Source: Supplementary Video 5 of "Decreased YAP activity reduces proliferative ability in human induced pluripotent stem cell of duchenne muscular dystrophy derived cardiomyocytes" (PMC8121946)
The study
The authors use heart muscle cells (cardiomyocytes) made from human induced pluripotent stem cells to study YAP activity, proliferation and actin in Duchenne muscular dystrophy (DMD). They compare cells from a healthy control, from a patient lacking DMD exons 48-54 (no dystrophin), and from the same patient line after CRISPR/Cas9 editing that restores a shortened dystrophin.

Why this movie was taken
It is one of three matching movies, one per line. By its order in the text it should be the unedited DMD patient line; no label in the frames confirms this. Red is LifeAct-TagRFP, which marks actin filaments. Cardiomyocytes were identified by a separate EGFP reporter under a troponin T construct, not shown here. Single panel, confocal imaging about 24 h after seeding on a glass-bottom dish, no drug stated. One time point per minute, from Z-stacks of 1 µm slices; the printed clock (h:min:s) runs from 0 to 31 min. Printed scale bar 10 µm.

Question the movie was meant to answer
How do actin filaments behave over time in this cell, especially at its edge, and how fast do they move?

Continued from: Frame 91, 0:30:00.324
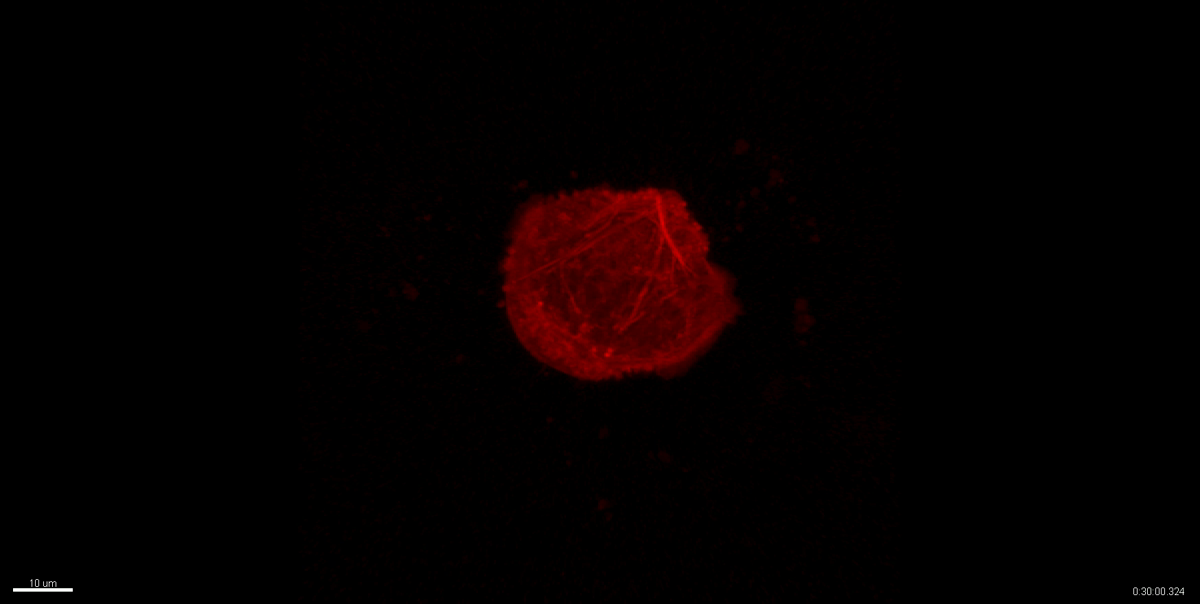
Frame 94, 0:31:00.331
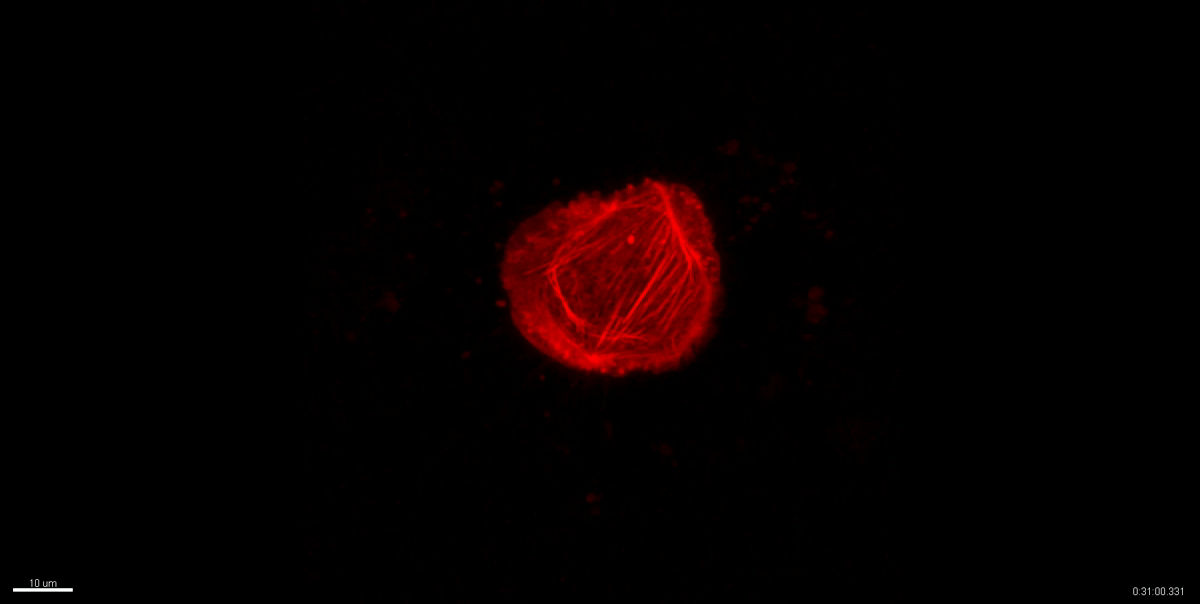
The cell appears to have restored its whole tensed frame in one minute, but this is not one minute of cell behaviour. The left strut is a single bold cable meeting the upper-left bundle at a sharp corner, many oblique cables again fill the right half, and the compact actin foci near the upper corner and at the lower margin are back. Meanwhile the right lobe, with its notch, is gone, a loss of roughly 3 µm, and LifeAct is stronger throughout than at thirty minutes.

Every structure matches the opening time point in place and brightness, far more closely than the time points one or two minutes later do, and loose particles outside the cell are back in their first positions too. Actomyosin recoil could withdraw a lobe, but it would not undo bleaching or put detached particles back. The first time point has almost certainly been repeated at the end; the two companion movies end the same way.

This jump therefore should not count as confirming the frame re-formation I described at thirty minutes, nor as an edge speed. The reliable record ends at thirty minutes: local protrusion, fluctuating cable brightness, and a slow inward creep of actin at about 0.05–0.1 µm/min.

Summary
This cardiomyocyte holds its shape with two actin systems: a broad lamella at the rim and, inside it, a frame of thick bundles and oblique cables, probably stress fibres pulling on adhesions. Through 30 min actin creeps inward around most of the cell. The left strut slides about 1.5 µm toward the centre and loses most of its contrast, while right-hand cables slide 1–2 µm toward a nearly stationary central cable and become fewer. Probably slow actomyosin flow gathers them from both sides. Meanwhile rim protrusions reshape from minute to minute. The right flank bulges by 9 min, is pointed by 17 and longer by 25; the upper-left shoulder advances 2–3 µm, mostly after 14 min; the margin beside the corner bundle withdraws about 2 µm. Cell area therefore grows by only about 4–7%. The 31-min frame is a repeat of 0 min.

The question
Largely answered for this cell. Edge actin is dynamic but local: spikes and notches change within a minute. The right lobe gains roughly 4 µm by 25 min, averaging near 0.15 µm/min, in steps of up to about 1.5 µm within a minute. Actin texture in the lamella moves inward at about 0.03–0.1 µm/min depending on the sector, and the inner frame at about 0.05. Single right-hand cables move at about 0.05–0.1 µm/min, reaching 0.17 between 21 and 25 min. These are speeds of patterns and bundles; one-minute sampling may miss faster single filaments at the edge. The 31-min frame must be excluded. Without comparing many cells of each line, this movie cannot link any speed to dystrophin loss.

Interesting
The flank just above the lobe withdraws by about 2 µm as the lobe grows, leaving a notch near the lower end of the corner bundle (17, 25 min). Pull from the bundle may restrain the edge there, leaving the neighbouring edge free to protrude. I am sure of the shape, unsure of the cause. Laser-cutting the bundle, with paxillin labelled, would test this.

Particles to the left shift about 2.5–4 µm toward the cell by 30 min and a pair to the right about 2.5 µm the opposite way, which stage drift cannot explain. Particles below hardly converge. With the inward slide of the cables, this suggests the cell tugs on surrounding matrix along one axis. My confidence is moderate. Labelled matrix or traction-force microscopy would help.

Roughly every eight to nine minutes the fan and cables brighten while the corner bundle dims, then the reverse, and a web appears and disappears beside the strut, which itself never splits. Total LifeAct rises and falls in step, and one companion movie (Video 4) shows a ripple of similar pace. Focus drift between fibres at different heights is therefore a likely cause, myosin cycles a less likely one. Fast volumetric imaging with a myosin light-chain reporter, with and without ROCK inhibition, would separate these.

